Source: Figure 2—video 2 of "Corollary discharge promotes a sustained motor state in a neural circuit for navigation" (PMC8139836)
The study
The authors image calcium in head neurons of moving worms to ask how temperature signals and the motor state (forward run or reversal) are represented from the sensory side of the circuit to the motor side.

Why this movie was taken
It is the constant-temperature counterpart of a recording made with oscillating temperature. A wild-type young adult, grown at 25°C, lies between an agarose pad and a coverslip, so it can bend its head and body but not leave the field. Left: spinning-disc confocal view of the head; GCaMP6s (green, brighter with calcium) and red mCherry/wCherry (reference); overlap looks yellow. Labels mark the AIY neurite and the somata of RME, AVA, RIM and SMDV. Right: green/red ratio traces titled AIY, AVA/E, SMDD, RMEL/R and RIM (SMDV is labelled in the image, SMDD in the traces). Trace background: green, forward run; red, reversal. About 1.2 volumes per second; printed clock 0 to 598.35 s; played at 5×. No scale bar.

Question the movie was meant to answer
Without temperature changes, does each neuron's activity vary with forward runs and reversals, and how do the neurons' activities relate to one another?

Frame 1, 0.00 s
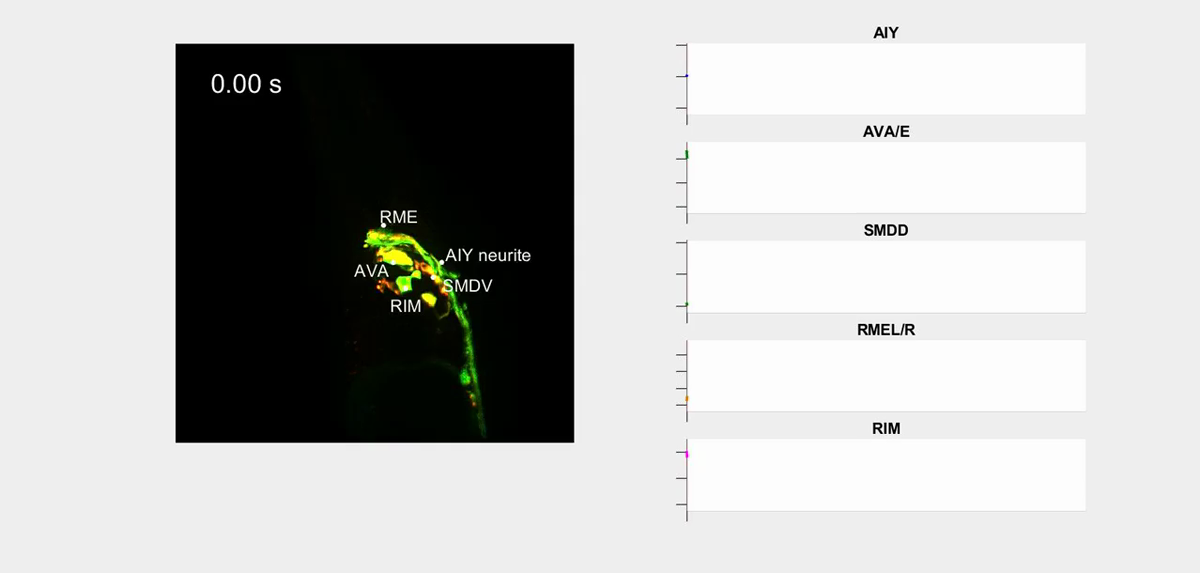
The head of this worm holds a short chain from sensation to movement. From other work, the thermosensory neuron AFD synapses onto the interneuron AIY, whose activity generally favours forward runs. AVA and AVE are command interneurons that drive backward movement through motor neurons of the ventral cord, and RIM, joined by gap junctions to AVA, AVE and also AIY, is active during reversals (PMC8570696). SMDD is most active in dorsal head bends and SMDV in ventral ones (PMC6010301). The RME class inhibits SMD and limits bending, but its dorsal and ventral members do this; removing only the left and right pair, the ones traced here, has no obvious effect (PMC4854516). AVA, RIM and SMDV somata cluster behind the nerve ring, RME sits at the ring itself, and their neurites meet in the ring. Among the traced cells AVA and AVE are the ones expected to send axons down the ventral cord. With temperature held constant, any rhythm must come from the network itself or from feedback from movement.

The worm probably starts in a reversal. AVA/E and RIM begin high on their axes while SMDD and RMEL/R begin low, and RIM's soma has strong GCaMP6s signal relative to the reference, as expected if the backward group is depolarised and calcium-loaded. AIY sits mid-range. This is a single time point, with no readable run or reversal shading yet and no later range for comparison, so the motor state remains an inference.

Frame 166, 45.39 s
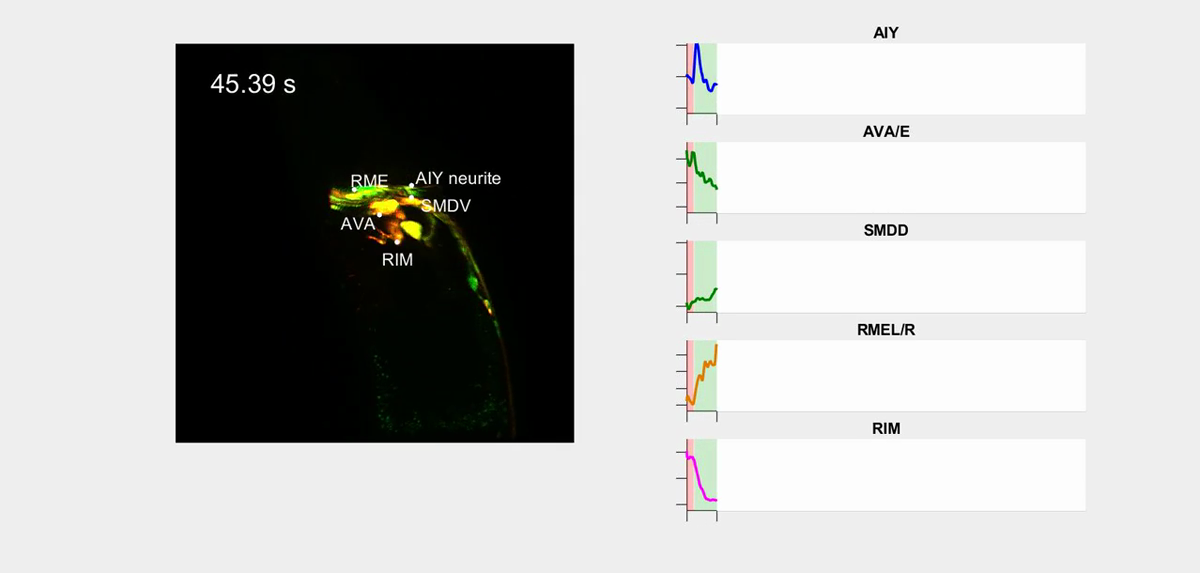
The network switches from reversal to forward run at about 10 s, and the run shading confirms the inferred starting reversal. The backward group shuts down: RIM holds high until the switch, then falls to its floor by about 35 s, its soma losing GCaMP6s signal relative to the reference. AVA/E dips, rebounds near the switch, then declines more gradually. RMEL/R climbs as RIM falls and ends near the top of its axis, while SMDD rises slowly, then faster at the end.

AIY behaves differently, surging around the switch, peaking near 15 s and falling below its starting level although the run continues. Here it marks the onset of forward movement more than its duration, and with temperature constant, a thermal step need not explain it. AIY may help trigger the switch or receive a motor-state signal; one transition cannot separate these. The slow declines probably combine calcium clearance with GCaMP6s decay, so neuronal silencing could be faster than the traces.

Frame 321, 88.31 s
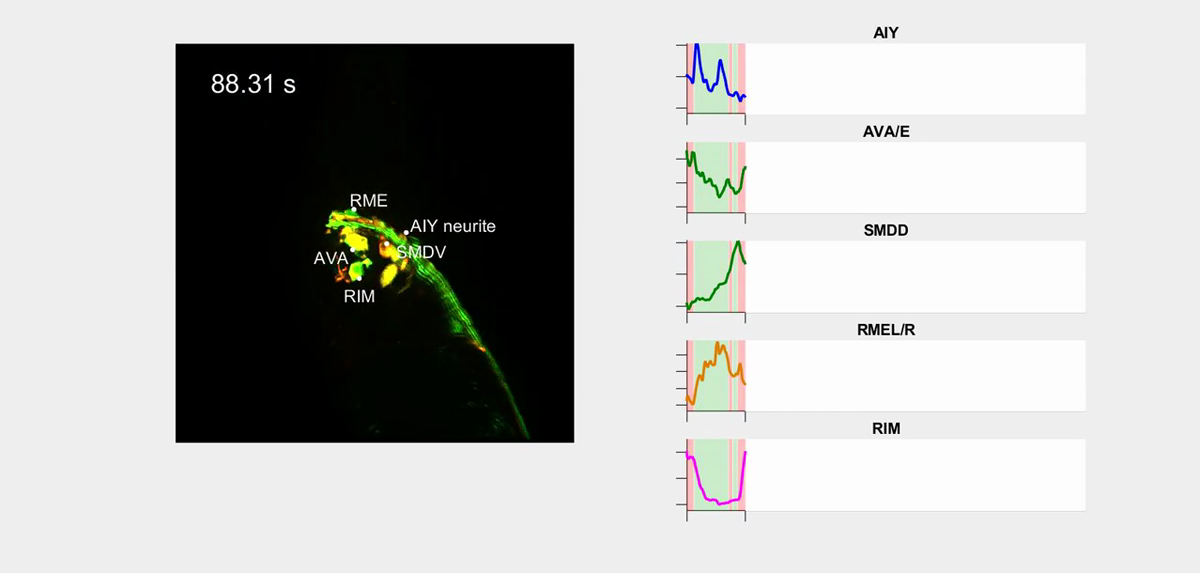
The forward run gives way to a sustained reversal at about 80 s, and the backward group re-engages. RIM rises from its floor to its starting level in under 10 s, its soma gaining GCaMP6s signal over the reference, while AVA/E climbs at the same time. Neurites entering the ventral cord also brighten, plausibly including AVA/AVE axons, though posture and focus may contribute. RIM's rise is much faster than its earlier fall, which fits slow calcium clearance and indicator decay.

A reversal of only a few seconds near 66 s leaves RIM almost unchanged; RIM may need stronger or longer drive. AVA/E makes a small bump, but this builds from about 50 s and peaks near 61 s while the worm still runs, then declines through the brief reversal. So AVA/E calcium can drift upward during a run without RIM following.

RMEL/R is already declining before that episode. SMDD climbs through it and falls only once the long reversal starts; its climb accompanies a sustained bend of the head away from the ventral cord, as expected for dorsal bending drive.

AIY peaks again near 50 s, well within the run, so my earlier reading of it as a run-onset marker was too narrow. It is low before the long reversal, consistent with, but not proving, withdrawal of forward-promoting drive.

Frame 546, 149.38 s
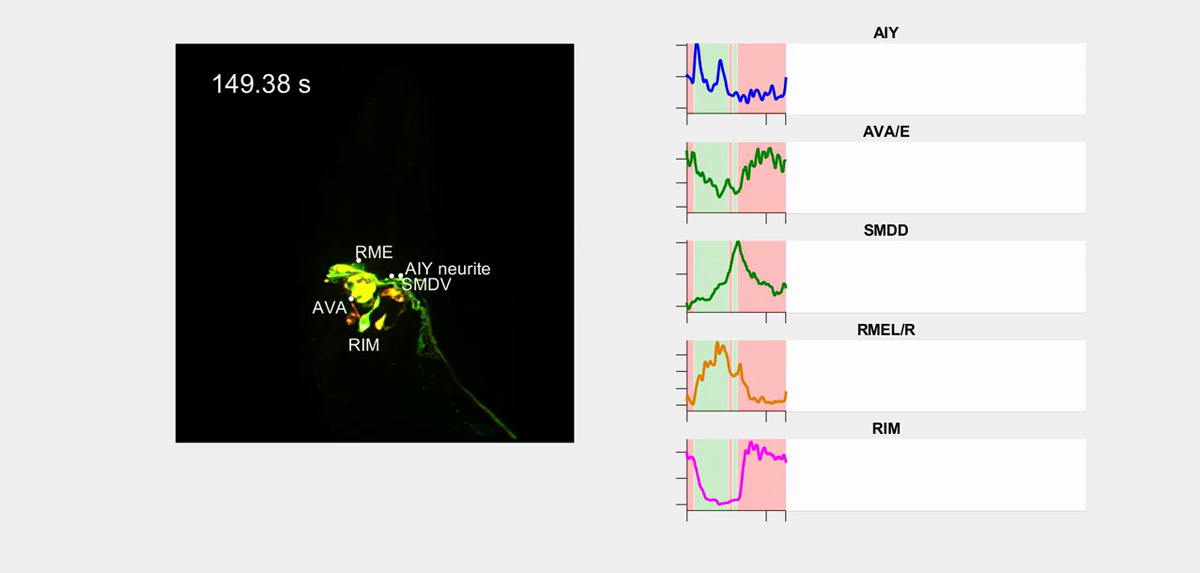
The network holds the reversal state for about 70 s, far longer than the few-second reversals typical of freely crawling worms. Confinement may prolong it, and with temperature constant, mutual excitation among AVA, AVE and RIM probably helps sustain it. The head meanwhile swings back and forth about every 10 s, so the held command state carries a rhythmic bending movement rather than stillness. RIM is near its maximum by about 95 s and stays high with a slight sag, its soma keeping strong GCaMP6s signal over the reference. AVA/E climbs until about 125 s and then sags, losing roughly a quarter of its height by 144 s while the reversal continues, again showing that these partners share a state but not a time course.

RMEL/R drops to near its floor by about 100 s, as expected if head-motor drive tied to forward movement is withdrawn. SMDD decays more slowly, never regains its run-time peak, and does not follow the individual head swings, perhaps because they are too brief for its somatic calcium.

AIY stays low with small fluctuations, then rises sharply from about 145 s while the shading still marks reversal. RMEL/R turns up too, and SMDD has lifted slightly. This resembles the start of the earlier reversal-to-run switch, but RIM is still high, so no switch has yet occurred.

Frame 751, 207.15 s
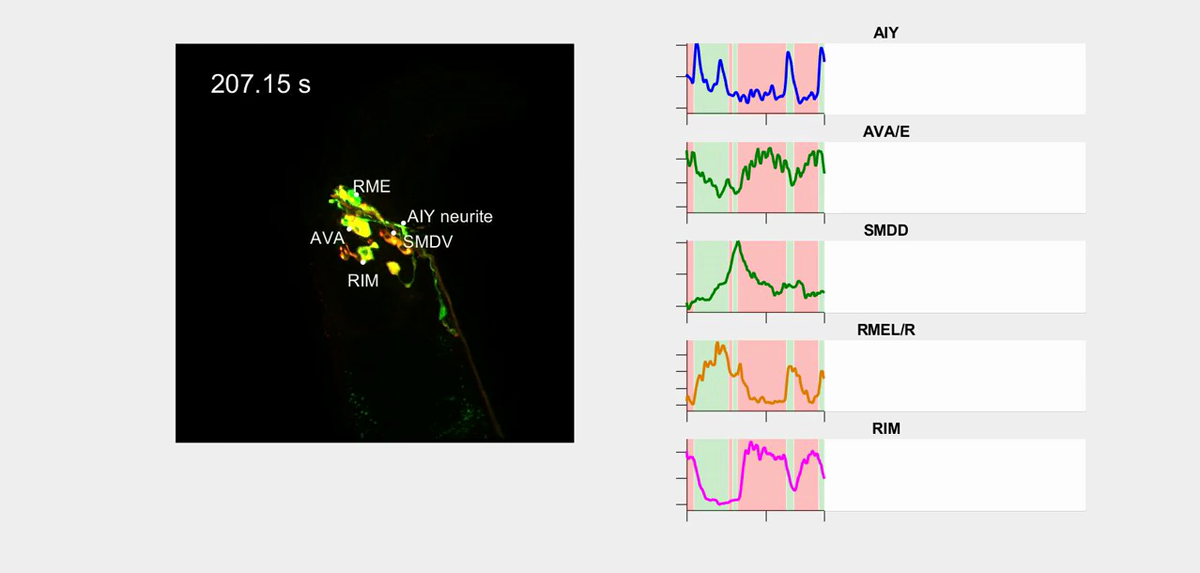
The network leaves the long reversal for a brief run at about 150-162 s, reverses again for roughly 35 s, then starts another run near 198 s. AIY's late surge thus did precede the switch, peaking near 153 s and fading before the next reversal; a second surge accompanies the latest run onset. With temperature constant, these peaks probably reflect internal state or motor feedback, though timing alone cannot show that AIY causes the switch.

RMEL/R rises with each run and sinks between them. RIM and AVA/E do the opposite, but RIM reverses its fall well above its earlier floor, probably because the run ends before its calcium clears. SMDD shows only a small hump, so it does not simply report forward movement.

Neurites entering the ventral cord lose GCaMP6s signal relative to the reference in both runs and regain it in the intervening reversal. This strengthens the case for AVA/AVE axons, although posture changes too.

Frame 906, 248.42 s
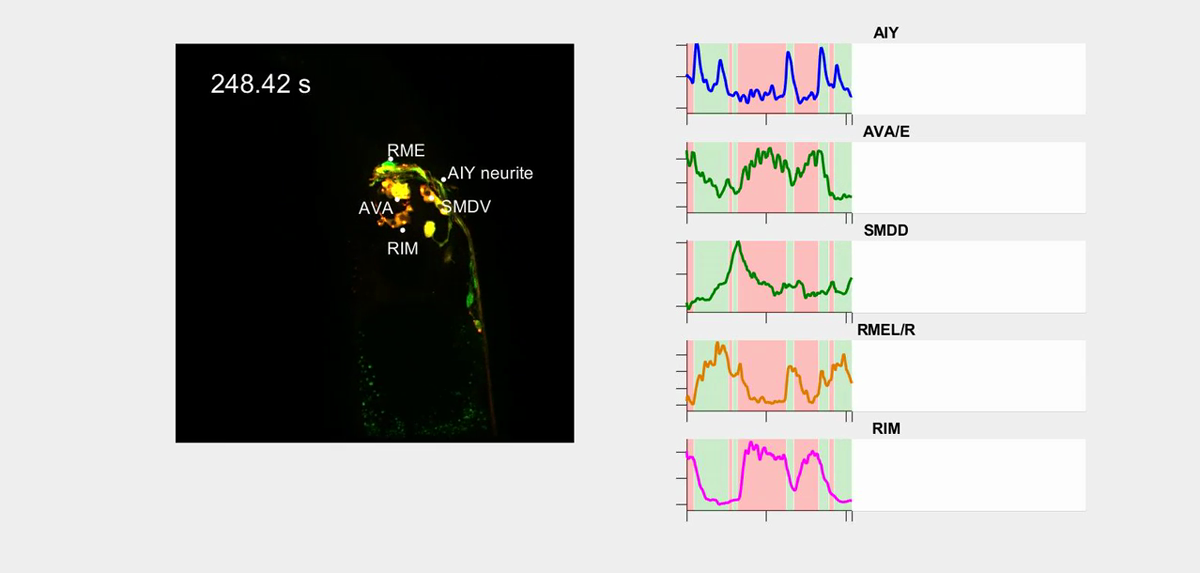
The forward state takes hold again and survives a brief reversal at about 216-221 s, so this second run settles more deeply than the one near 150 s. AVA/E falls steeply to its lowest level by about 225 s, and RIM reaches its earlier floor by about 230 s, its soma losing GCaMP6s signal relative to the reference. Neither visibly rebounds during the interruption, so a short reversal may need little drive from this group, or drive too small or brief for these calcium traces to resolve.

AIY declines from its surge, then makes a smaller peak near 225 s, just as running resumes, again following the transition more than the run's duration. RMEL/R climbs through the interruption, peaks near 235 s, and then falls within the run. SMDD rises as it falls, while the head turns from a ventral bend toward a dorsal one, so SMDD here probably reports bending added to motor-state drive.

The cord neurites brighten modestly near 220 s and 248 s despite low AVA/E, but in the reference signal as well as in GCaMP6s and with the head bent. This looks mainly like posture or focus, so cord brightness alone says little about AVA/AVE.

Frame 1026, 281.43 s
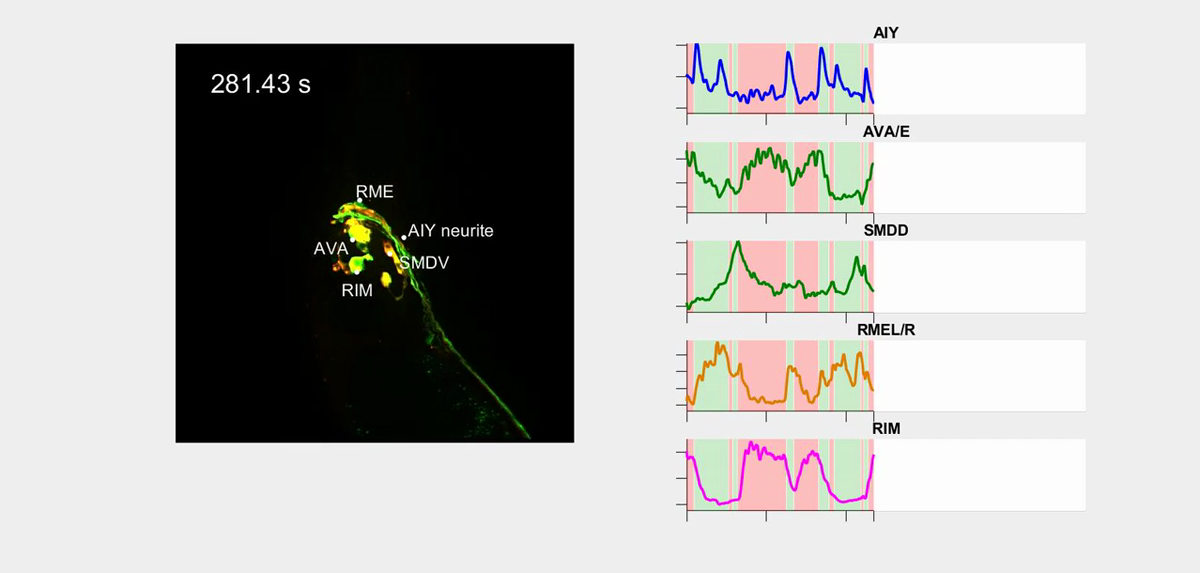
The network goes from run back to reversal, and AVA/E climbs slightly ahead of RIM this time. AVA/E dips to its low near 263 s, around a very brief reversal, rebounds and keeps rising during the short run that follows. RIM stays near its floor until about 269 s, then shoots up as the sustained reversal begins near 274 s, its soma gaining strong GCaMP6s signal over the reference. AVA/E reaches half its rise only about 3 s before RIM, and part of its early climb merely undoes the dip, which falls in a moment of fast head movement. AVA/AVE may recruit RIM through their coupling, although a shared input could also produce this order.

AIY surges near 270 s, after the brief reversal, but AVA/E is already rising and the run soon fails. An AIY peak therefore neither guarantees a lasting run nor excludes backward-command activity.

SMDD peaks near 256 s as the head reaches an extreme dorsal bend, with RMEL/R rebounding just behind it near 260 s; both fall as reversal takes over.

The posterior ventral-cord neurites now gain GCaMP6s signal relative to the reference, partly reviving the AVA/AVE reading, but the body has also bent.

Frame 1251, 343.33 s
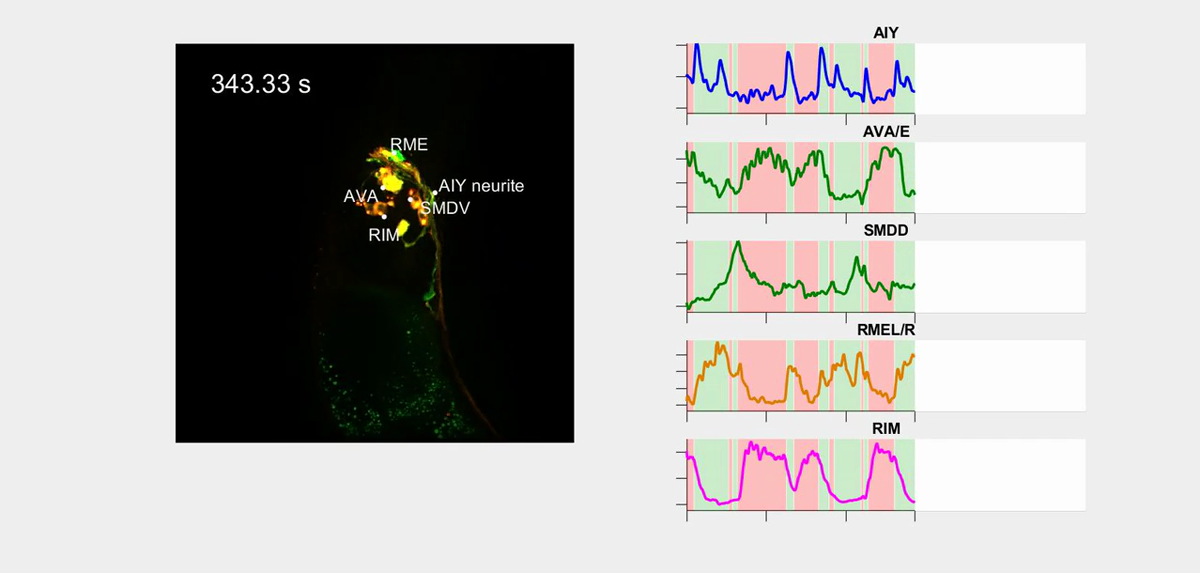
The network completes a reversal of nearly 40 s and switches to a run near 313 s, but its backward group does not shut down together. RIM is already falling early in the run and is about halfway down by 324 s, while AVA/E stays high for several seconds, then drops steeply to near its floor by about 330 s. RIM reaches its floor only near 337 s, its soma losing GCaMP6s signal relative to the reference. So shared state does not enforce a fixed order; differing inputs or calcium clearance probably contribute.

AIY begins rising around the switch, peaks near 316 s while AVA/E is still high, and makes a smaller peak near 331 s. RMEL/R climbs from its floor through the run, and an RME soma brightens in GCaMP6s. SMDD only fluctuates, again poorly tied to motor state.

Ventral-cord neurites carry strong GCaMP6s signal during reversal and lose it by 324 s, before most of the AVA/E fall. This fits a reversal-linked signal, but not AVA/AVE axons exclusively.

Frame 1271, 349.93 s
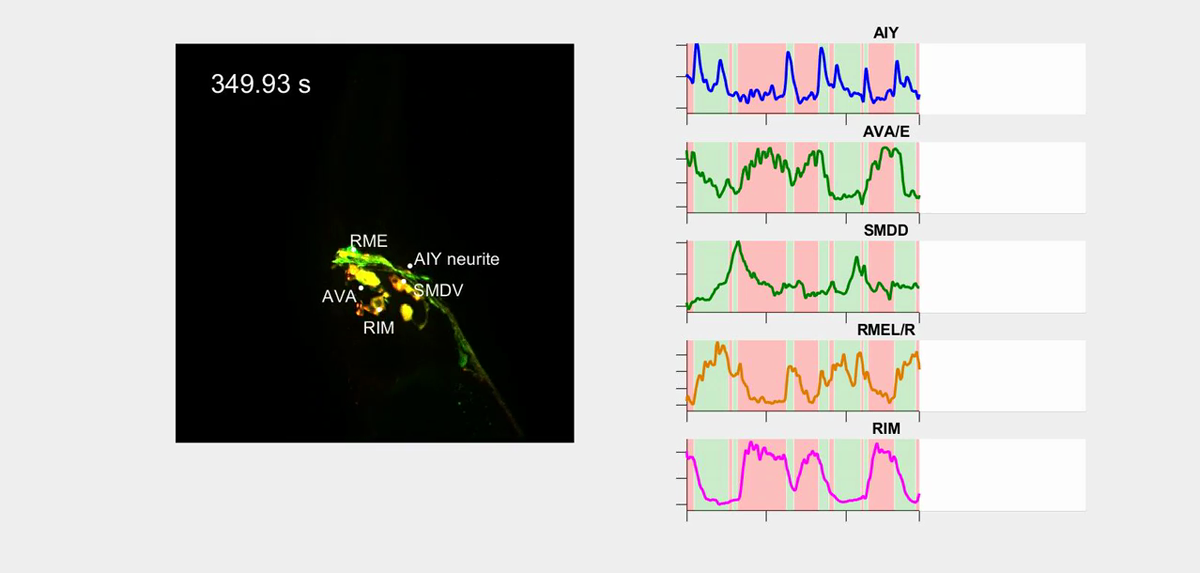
The run gives way to a reversal at about 347 s. The worm jerks its head back toward the tail within about a second, bends it sharply, and reversal shading then appears. RIM lifts off its floor in the last second or so, while AVA/E still shows no sustained rise. This is the opposite order to the reversal near 274 s, so AVA/E need not lead RIM. RIM probably has other inputs, or the AVA/E calcium signal lags its voltage, but the lift rests on only a few samples.

AIY dips to a low level, and RMEL/R, after peaking late in the run, drops abruptly at the end, as expected if forward-related drive is withdrawn. The fast movement displaces the two channels within a volume, so the ratios around it are less reliable.

Nerve-ring and ventral-cord neurites gain GCaMP6s signal over the reference while AVA/E stays low. The signal is again reversal-linked, but posture changes too and neurites other than AVA/AVE axons probably contribute.

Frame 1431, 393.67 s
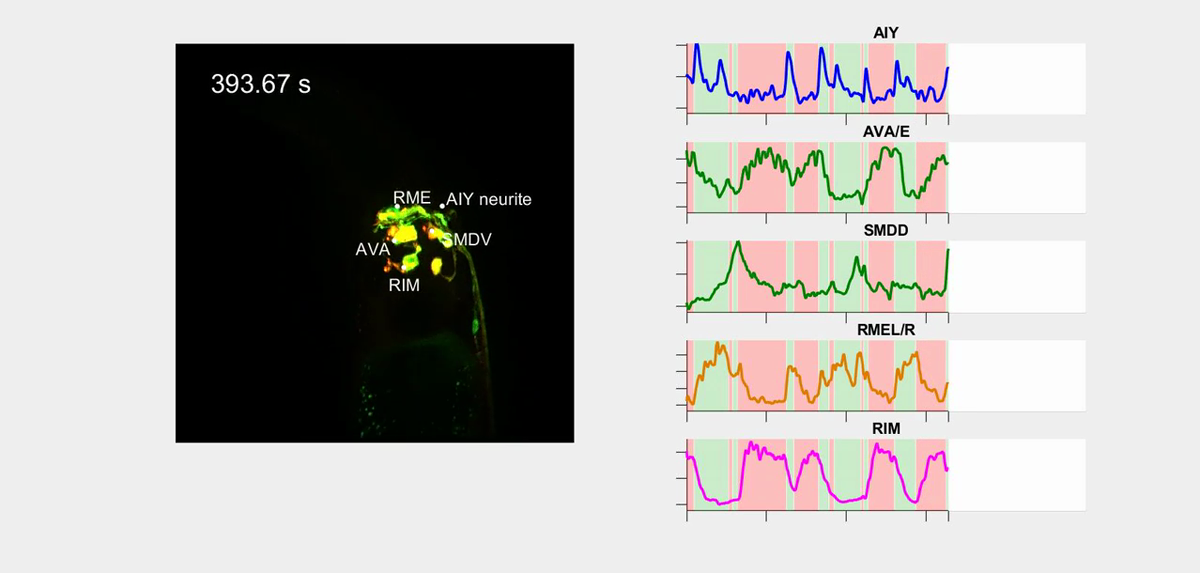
The network sustains a reversal for about 45 s, then tips into a run near 390 s. RIM confirms its early lift: it is well up by 357 s and near its plateau by about 367 s, its soma gaining strong GCaMP6s signal over the reference. AVA/E starts rising a few seconds later and climbs in steps until almost the end of the reversal, reaching half its rise about 7 s after RIM. The backward state can therefore begin with little somatic AVA/E calcium, perhaps through other inputs to RIM; AIB, for example, is another reversal-active gap-junction partner (PMC8570696).

The switch starts inside the network before the worm is scored as running. From about 385 s RIM turns down, AIY and RMEL/R turn up and SMDD begins to climb; by 390 s RIM has lost nearly a third of its height, while AVA/E remains high. AIY made only small bumps earlier in the reversal. These cells move so close together that their order cannot be read here.

SMDD jumps within seconds to near its earlier maximum as the head swings into a held dorsal bend, unlike its slow earlier rises. This probably reflects dorsal bending drive as forward movement begins. Cord neurites dim at the switch, but also near 379 s within the reversal, where GCaMP6s and reference fade together, so their brightness is an unreliable state marker.

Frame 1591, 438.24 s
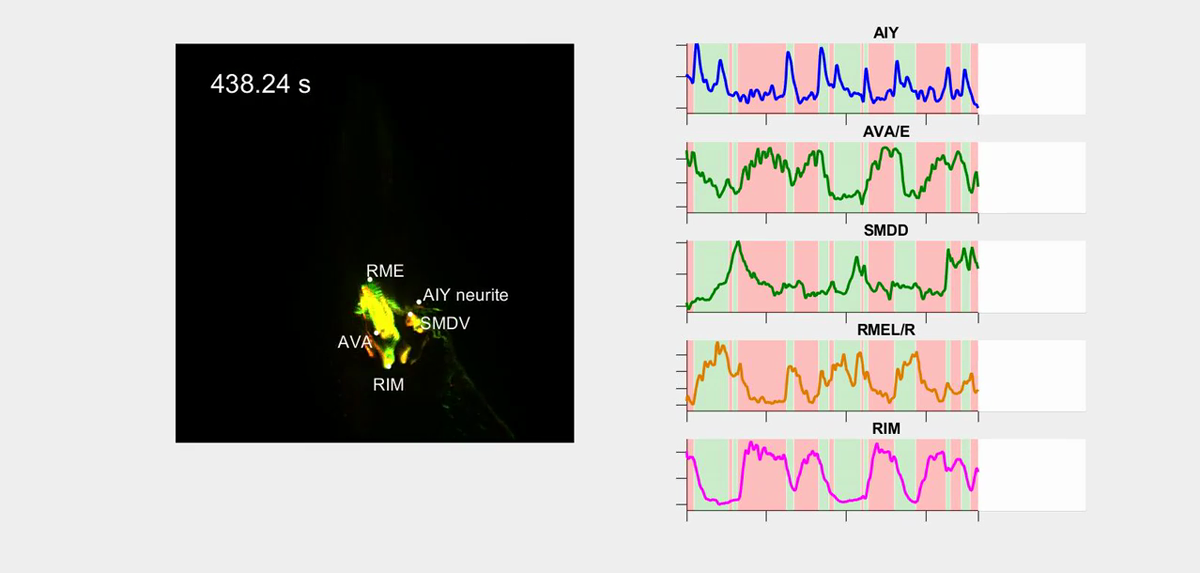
The network now flips between states without settling. The run begun near 390 s ends within about 7 s, a reversal of some 15 s follows, the worm runs again from about 411 s, and reversal returns near 427 s. RIM shows why such flips look partial: it only dips in the first run, recovers in the reversal, falls to about a quarter of its range in the second run as its soma loses GCaMP6s signal over the reference, then rebounds without reaching its floor. Brief runs probably end before its calcium clears.

AVA/E moves with RIM through the second run, falling steadily from about 410 s to a low near 428 s, and both turn up together as reversal resumes. AVA/E then peaks near 434 s and drops again while RIM stays up. About 12 s into this reversal the worm jerks its head sharply back toward the tail; AVA/E has already turned down, though smearing makes its value during the jerk uncertain.

AIY peaks near both run onsets, the second time near 418 s, then sinks to about its lowest level yet as reversal resumes. RMEL/R rises only modestly in each run. SMDD stays elevated but jagged across both states, so its earlier jump was not simply a run-onset signal; sustained dorsal drive is more likely, since the head is bent dorsally in both runs.

